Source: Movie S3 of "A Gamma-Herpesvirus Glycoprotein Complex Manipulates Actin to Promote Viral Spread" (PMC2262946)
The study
The authors infect cultured cells with Murine gamma-herpesvirus-68 (MHV-68), a mouse virus related to Epstein-Barr virus, and use fixed-cell staining, viral mutants and live confocal imaging to study the surface of infected cells and how the virus spreads between cells.

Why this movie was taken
It is a closer look at one long process of a single infected BHK-21 (hamster kidney fibroblast) cell. The virus carries eGFP fused to gM, an abundant glycoprotein of the virus particle, so green marks gM; single tagged particles can be bright enough to see by confocal microscopy, but gM is also present on cell membranes and vesicles. Cells were infected at 1 p.f.u./cell for 16 h before imaging. Top panel: gM-eGFP (green on black). Bottom panel: phase contrast image of the same field. One image every 10 s for 10 min; the printed clock runs from 0 to 600 s. Scale bar 20 µm. No uninfected or mutant control is shown in this movie.

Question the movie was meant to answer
How do the green signal and the outline of the process behave over 10 min, if they change at all?

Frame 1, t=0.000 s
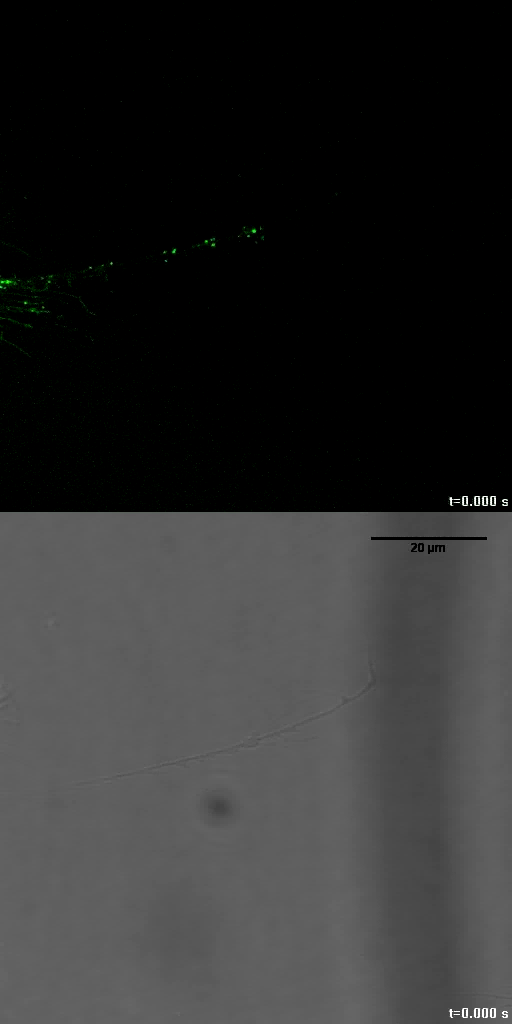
The system is the edge of a BHK-21 fibroblast 16 h after infection with MHV-68, when viral glycoproteins are being made in quantity. In gamma-herpesviruses generally, gM enters the secretory membranes, joins particles as they acquire their envelope in cytoplasmic vesicles, and reaches the plasma membrane as those vesicles fuse with it. Fibroblast processes are normally supported by actin, with microtubules in the thicker ones, and can extend, retract and carry cargo. The movie asks whether this process and its gM move over ten minutes, which bears on how virus might reach neighbouring cells.

At the start, the cell body lies outside the field, and one slender process reaches tens of micrometres from it, with small side projections and a sharply bent tip. gM-eGFP sits in discrete spots and clusters along the process and also marks thin filaments fanning out near the cell, so gM is in or on these extensions too. If the two panels align, the last cluster lies near a roughened, branched stretch, and the process continues nearly 20 µm beyond it with little detectable gM. The spots could be virions or gM-bearing vesicles, inside or on the surface; a single frame cannot separate these, or show movement.

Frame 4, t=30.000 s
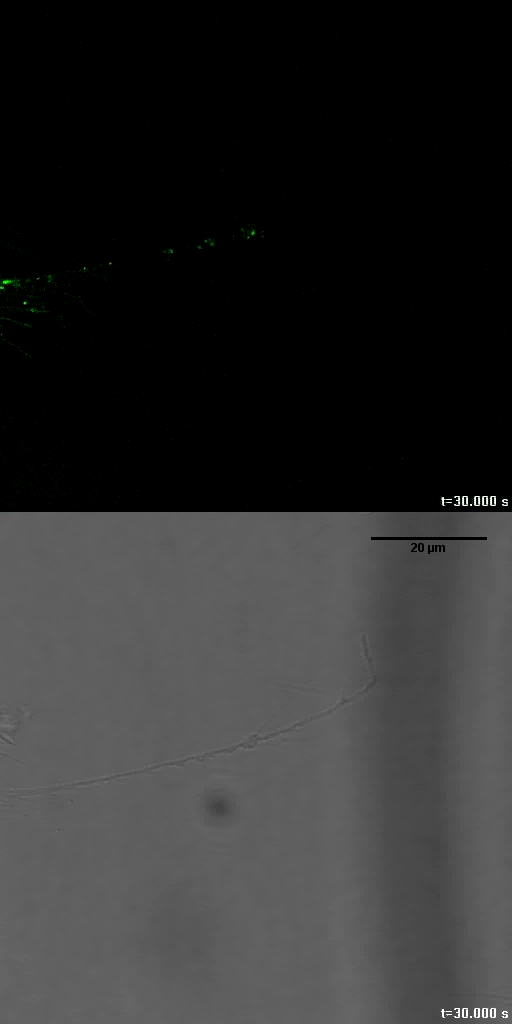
The gM-bearing clusters of the outer process hold their places for these 30 s, with no net run toward the tip. The three outer groups stay within about half a micrometre of their stations, and only spots within them rearrange or dim slightly. Nearer the cell, one spot steps inward by about 1 µm between 10 and 20 s and then stops. That mixture fits cargo that is tethered, paused or stuck to the surface, with an occasional slip, better than sustained microtubule transport, which in other cells covers about a micrometre per second.

The segment beyond the bend becomes much clearer between 10 and 20 s and leans slightly back toward the cell. It can already be traced faintly to about 7 µm at 10 s and reaches about 8 µm at 30 s, so most of the apparent gain is probably focus, with perhaps a micrometre of real growth. The shaft near the cell and fine side filaments also become clearer in phase. The same shift, or bleaching, could explain why gM on the thin filaments fades, so this is not evidence of gM loss. The stretch beyond the last cluster still shows little gM.

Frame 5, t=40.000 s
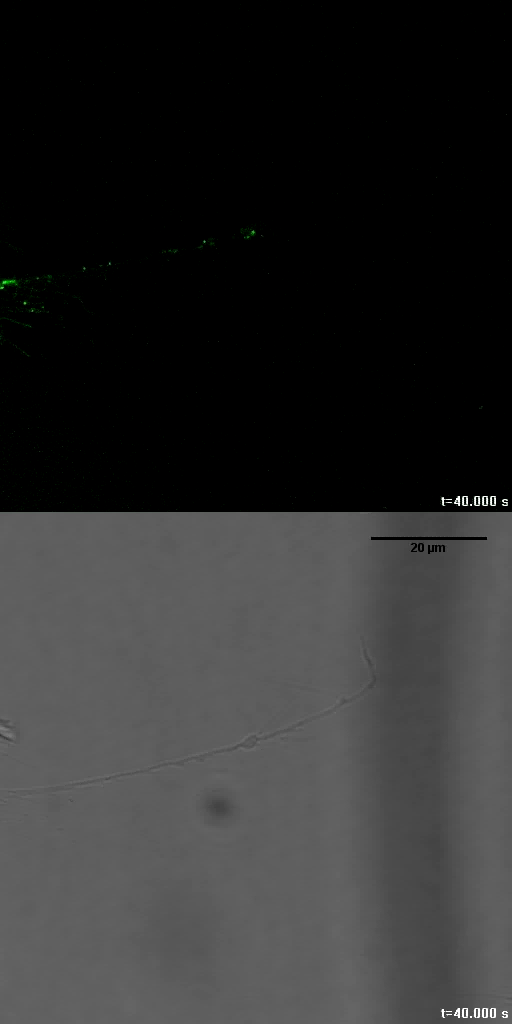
The process keeps its gM in place for another 10 s: the three outer groups stay at the same stations and none advances into the gM-poor stretch beyond them. The innermost of the three looks dimmer and flatter, while a spot closer to the cell brightens without clear displacement. Small movements of vesicles or virions in and out of the thin confocal section could do this, so it does not show delivery or release of virus.

Some thin filaments beside the cell show gM more clearly again, which argues against bleaching or lasting gM loss as the cause of the earlier fade. The distal segment bends slightly further back but does not lengthen, so the earlier gain has not continued as steady growth. Fine side filaments fade in phase, and the folded cell edge that reached into the field shrinks back by about 2 µm. Ruffle movement is possible there, but a focus change could contribute to both.

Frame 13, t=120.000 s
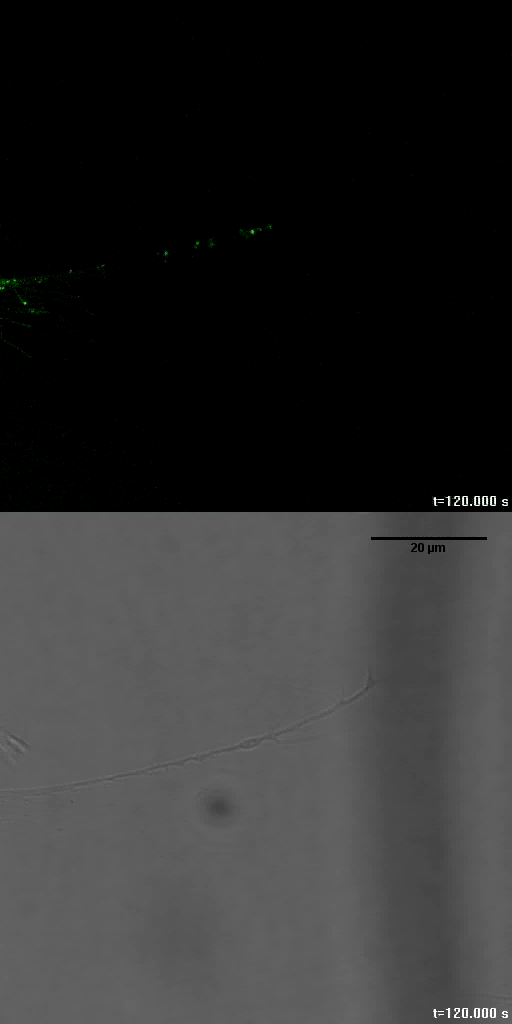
The process moves part of its gM slowly toward the cell while its shaft holds its length and its tip changes shape. Between 40 and 120 s, the spots nearer the cell shift inward by about 1 to 2.5 µm, and the innermost outer group and one spot of the middle group by about 1 µm. The last group's brightest spot and the roughened swelling beneath it stay put. Cargo sliding along a shaft that does not itself shorten would give this, at up to about 2 µm/min; in HeLa cells, virus particles carried on protrusions by retrograde actin flow average about 2 µm/min [PMC2518865]. Two fainter spots appear roughly 1.5 and 3 µm beyond the last group's brightest one; local movement or spots entering the section could explain them.

The segment beyond the bend shortens from about 8 to 3 µm, mostly between 40 and 60 s, and then remains a short stub. Around 70 s it looks doubled, so it may fold or swing out of the focal plane rather than simply retract. The nearby shaft stays clear and the stub persists, so focus alone explains this poorly.

gM dims along the whole process toward 80 s and recovers by 110–120 s, pointing to focus rather than bleaching or release. The cell-edge fold withdraws, then re-emerges in a changed shape about 5 µm into the field, consistent with active ruffling.

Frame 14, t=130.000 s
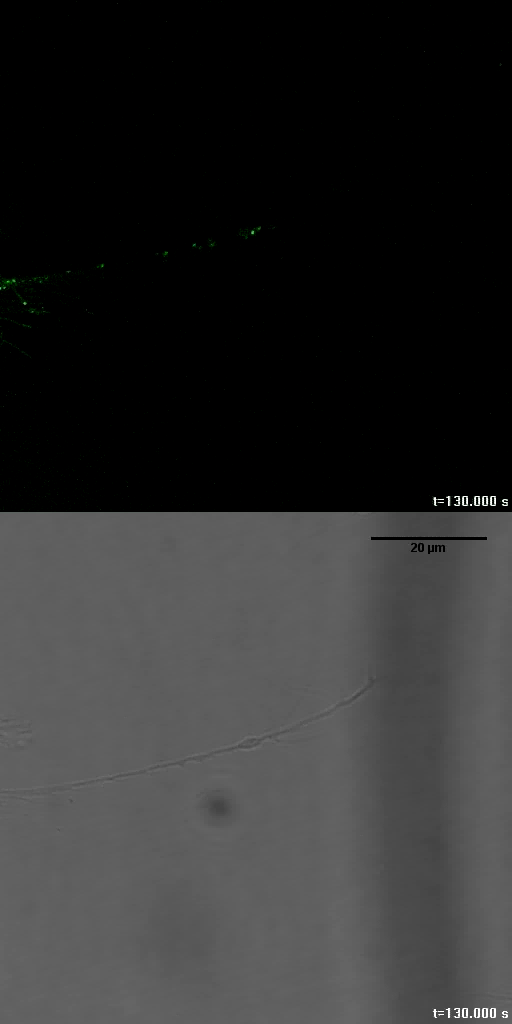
The process holds its shape and most of its gM in place for these 10 s, while the neighbouring cell edge keeps remodelling. The innermost and last groups stay at their stations, and one spot of the middle group creeps inward by about half a micrometre. Beyond the last group, the outer of the two new spots is lost and the inner one brightens where it was, which favours passage through the confocal section over a lasting advance toward the tip. A spot closer to the cell brightens without moving, as expected for a tethered vesicle or virion shifting slightly in depth, and its neighbour continues its slow inward drift.

The gM-bearing filaments beside the cell keep nearly the same positions and lengths, so they look anchored or paused on this timescale rather than actively growing or retracting. The stub beyond the bend persists, fainter but not clearly shorter.

The cell-edge fold spreads from a compact ridge into a looser, wrinkled one within 10 s. That is probably continued actin-driven ruffling, showing that at least this part of the cell's surface remains active late in infection.

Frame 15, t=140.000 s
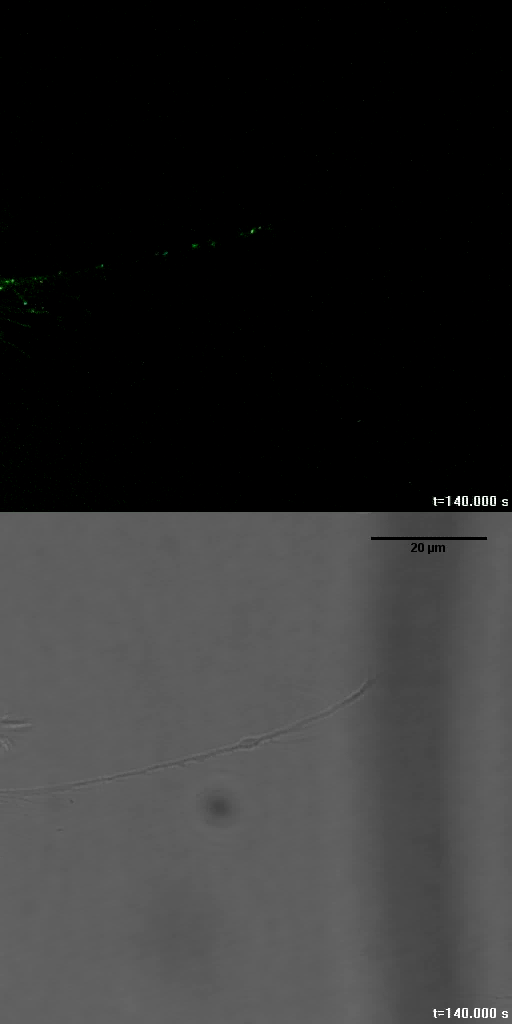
The process keeps its outer gM anchored for another 10 s while one spot nearer the cell slides inward and the extreme tip and cell edge continue to move. All three outer groups stay at their stations. Spots in the middle group sharpen as the innermost group dims slightly, which fits small shifts of tethered virions or vesicles through the confocal section. The spot that has been drifting along the shaft closer to the cell moves about 1.4 µm further inward, its largest recent step, although a second particle entering the section could exaggerate it. Mobile and held gM therefore share one shaft.

The upright stub beyond the bend is now barely visible, leaving a more smoothly tapered end from which a very thin strand runs straight on. The stub may have folded, retracted, swung into line with the shaft or left focus; the shaft shows no matching shortening.

The cell-edge fold separates into a narrow, finger-like ridge and a smaller fold beside it, while still reaching about 5 µm into the field. This is probably further actin-driven ruffling.

Two faint specks appear in the gM channel far from the process. They could be free virions, fluorescent debris or detector noise, and nothing links them to release from this cell.

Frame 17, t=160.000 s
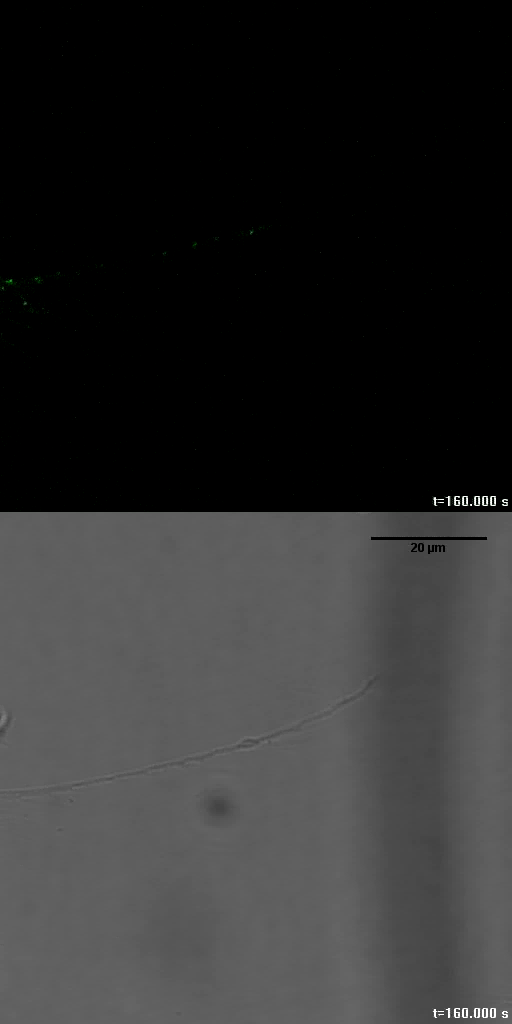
The infected cell pulls back its edge fold while the long process and nearly all its gM stay in place. The finger-like ridge shortens from about 5 µm to under 2 µm within the field over 20 s, fastest in the first 10 s, and ends as a small rounded fold. That rate, about 0.2 µm/s, suits a collapsing actin ruffle, though the ridge could also be tilting out of focus.

The innermost and last gM groups keep their stations, and the shaft neither lengthens nor shortens clearly. In the middle group, the outer spot shifts away from the cell by about 1 µm while its neighbour stays, so the group spreads apart; this short outward step means that not all gM movement here is toward the cell. By 160 s gM dims along the process and nearly disappears from the thin filaments beside the cell, mostly in the last 10 s. Fine side filaments also fade in phase, so a focus shift is more likely than gM loss, as in the reversible dimming near 80 s.

The two distant specks are gone and others appear elsewhere, so detector noise now seems likelier than free virions.

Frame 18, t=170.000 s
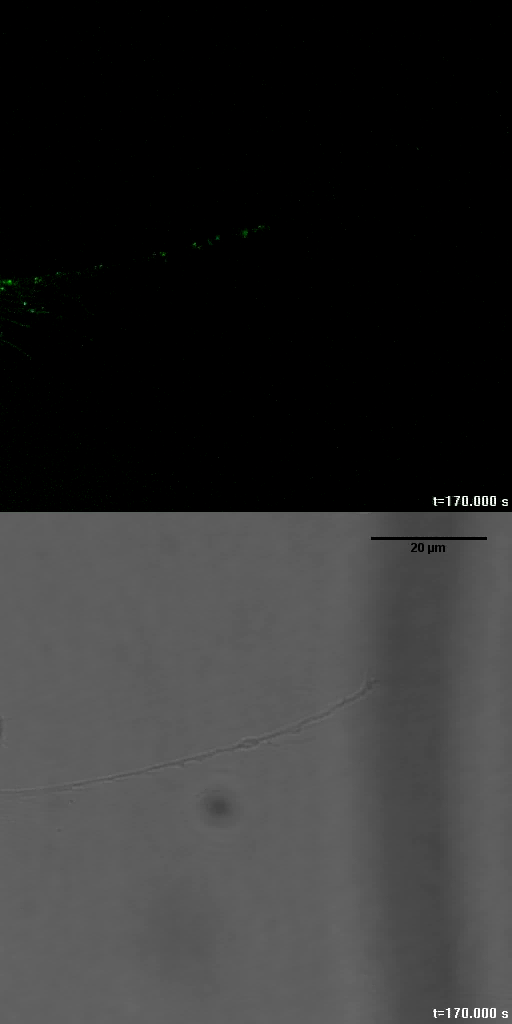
The process still carries its gM at the same stations, and the signal recovers within 10 s along the shaft and on the thin filaments beside the cell. The filaments reappear near their former positions, several micrometres long. New synthesis, delivery or outgrowth would be unlikely to restore so many structures together, so this supports a focus shift as the cause of the dimming at 160 s and argues against gM loss.

The filament signal looks beaded, perhaps gM patches in the membrane or virions lined up along it, though noise in so weak a signal could also break it up. Faint spots again lie 2–3 µm beyond the last group's brightest spot, fitting particles held there that pass in and out of the section rather than a steady advance.

The cell-edge fold has almost left the field, continuing its withdrawal. The process keeps its length, with only a slight bend at its tip, so the two behave independently.

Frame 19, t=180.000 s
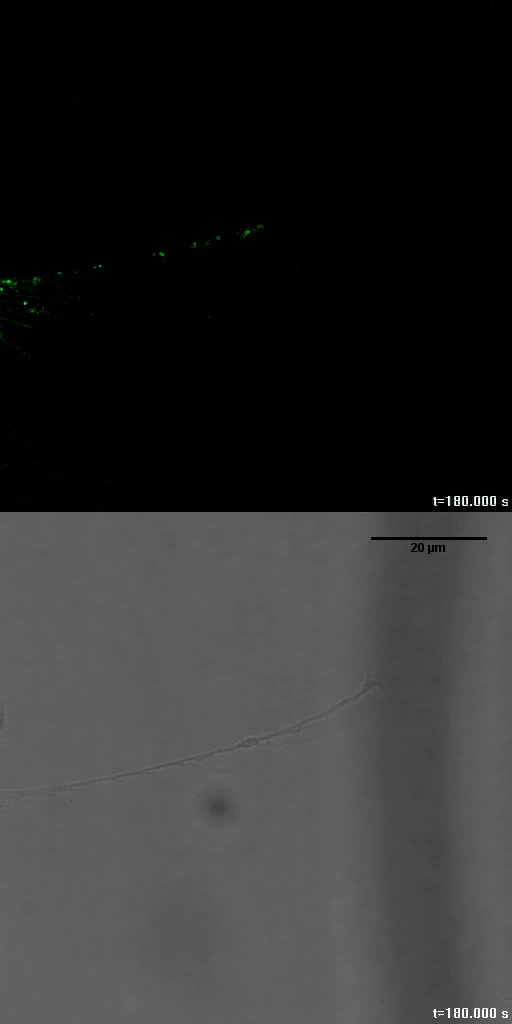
The process keeps its gM where it was while the signal continues to recover. All three outer groups are brighter at unchanged stations, as are spots closer to the cell, and the thin filaments beside the cell still fan out from much the same positions. Brightening this widespread without displacement fits the process settling back into the confocal section better than new gM arriving. The faint spots 2–3 µm beyond the last group's brightest spot are now clearer but no further out, so they look like held virions or vesicles, and the distal stretch still shows little gM.

At the tip, a short upright projection of roughly 2 µm seems to reappear near the bend, making the end look slightly forked. The earlier stub may therefore have folded or left focus around 140 s rather than been lost, though regrowth is possible. The shaft keeps its length, and the cell-edge fold remains almost outside the field.

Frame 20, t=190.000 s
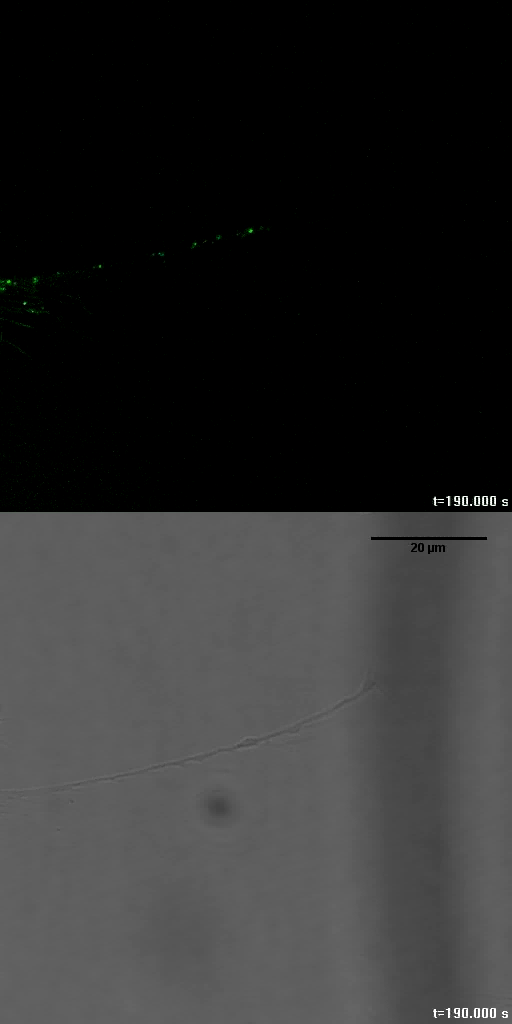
The process keeps its gM anchored for another 10 s. All three outer groups hold their stations, but their spots change unequally: the innermost group dims and flattens, while the last gathers into one compact bright spot with only faint signal 2–3 µm beyond it. Because neighbouring groups change in opposite ways, a uniform focus shift is not enough. Tethered virions or vesicles probably jiggle a micrometre or less, or shift in depth, without net transport, and the distal stretch still shows little gM.

The gM-bearing filaments beside the cell keep their positions and lengths, ending within a fraction of a micrometre of where they did at 180 s. This strengthens the view that they are anchored, with no growth or retraction visible here.

At the tip, the upright projection persists as a thin, faint extension and the fork is less distinct, probably a small bend. The cell-edge fold has now all but left the field, leaving only faint traces at its edge, so its withdrawal is nearly complete while the shaft keeps its length.

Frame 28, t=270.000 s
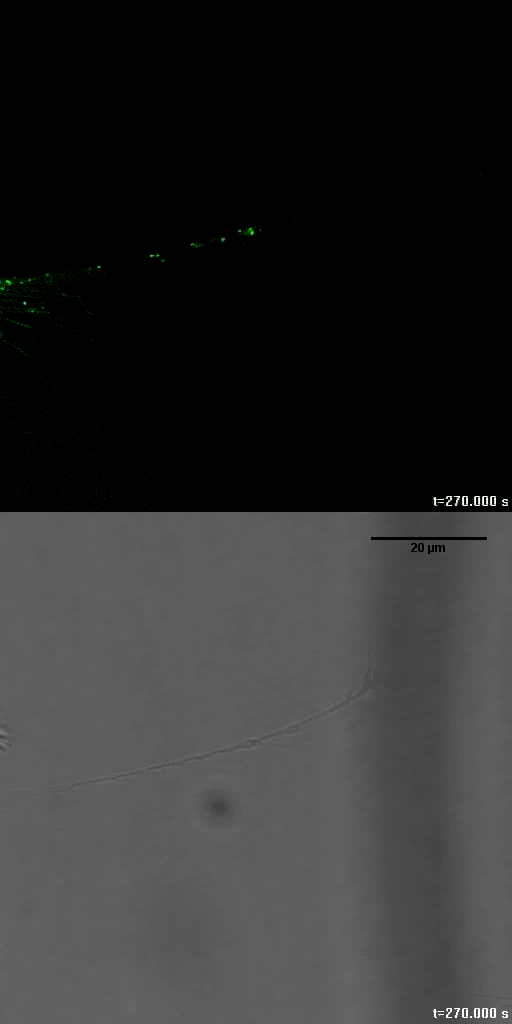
The process re-extends its tip while its shaft and outer gM groups stay largely in place. The segment beyond the bend lengthens from roughly 2 to 7 µm, mostly between 200 and 230 s, and remains upright to 270 s. It persists while gM brightness rises and falls, so focus alone is a poor explanation. Actin-driven growth, unfolding, or a swing back into focus could each produce it, and it still carries little detectable gM.

gM stays dim at 190–200 s, dims again near 240 s after a brief recovery, and recovers by 260–270 s, with more spots visible in the last group. The innermost group's spots drift inward by only a fraction of a micrometre, and the middle group's outermost spot ends about half a micrometre further from the cell. Nearer the cell, the spot that had slid along the shaft earlier moves inward by another 2 µm, mostly between 200 and 230 s. It outruns the spots around it, so it is moving relative to the shaft or its neighbours rather than being carried with the whole process. The filaments beside the cell return along their old paths, again favouring anchored material moving through the section.

The cell-edge fold reappears briefly at 200 s and again at 270 s, so its earlier withdrawal was not final; this suggests repeated ruffling.

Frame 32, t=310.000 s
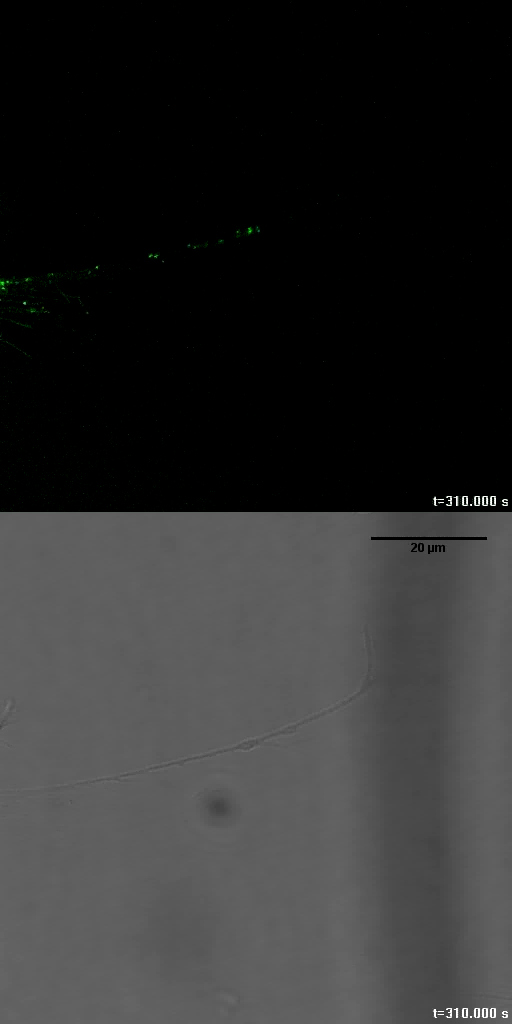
The process extends its upright tip further while its outer gM groups stay nearly in place. The segment beyond the bend gains about 3 µm, reaching roughly 10 µm, and leans back toward the cell as the sharp corner relaxes into a smooth curve; a short, thin spur remains at the old corner, leaving the end slightly forked. Actin-driven growth or straightening could explain this; its clearer outline means focus may add to the apparent gain. The upright tip shows no gM above background, so this growth or unfolding does not visibly carry virus outward.

The outer groups shift toward the cell by half a micrometre or less, except for one spot of the middle group that moves about 1 µm, and that group dims. Most thin filaments beside the cell keep their endpoints, as expected for anchored filaments, although the longest, kinked one draws in its far end by a little under 1 µm.

Very faint specks, near detection limit, appear along the line of the process, about 10–15 µm beyond the last group; they may be sparse gM or noise.

The cell-edge fold changes from compact to finger-like and swings several micrometres along the edge, probably by renewed ruffling.

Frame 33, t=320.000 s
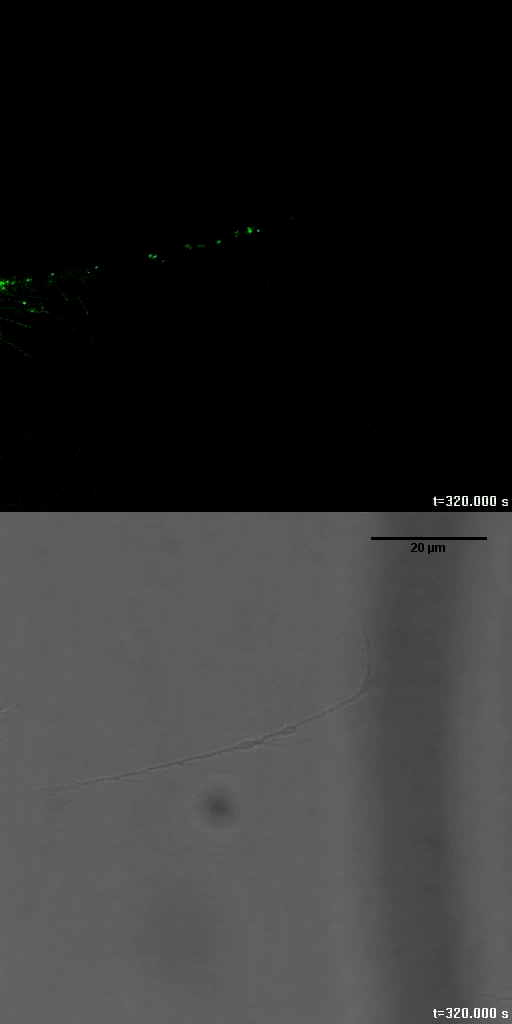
The process holds its gM in place while the cell edge keeps remodelling. All three outer groups stay at their stations; the middle group resolves into more distinct spots, consistent with tethered virions or vesicles shifting slightly in depth rather than travelling along the shaft.

Beside the cell, one short gM-bearing filament becomes more continuous as its neighbour dims, yet their endpoints barely change. Such opposite changes suggest that individual filaments tilt or shift through the section, with no clear growth or retraction.

The specks 10–15 µm beyond the last group are not detected in this frame, but another faint one lies about 7 µm beyond it, again on the line of the process. A spot about 15 µm beyond the group also showed at 260 and 280 s. Because these faint signals keep falling on the process, a few held particles in the distal stretch are likelier than noise.

The upright tip fades but reaches about the same height, so its extension has paused. The cell-edge fold collapses from a finger-like ridge to a thin remnant, probably another ruffle subsiding, though tilting out of focus could contribute.

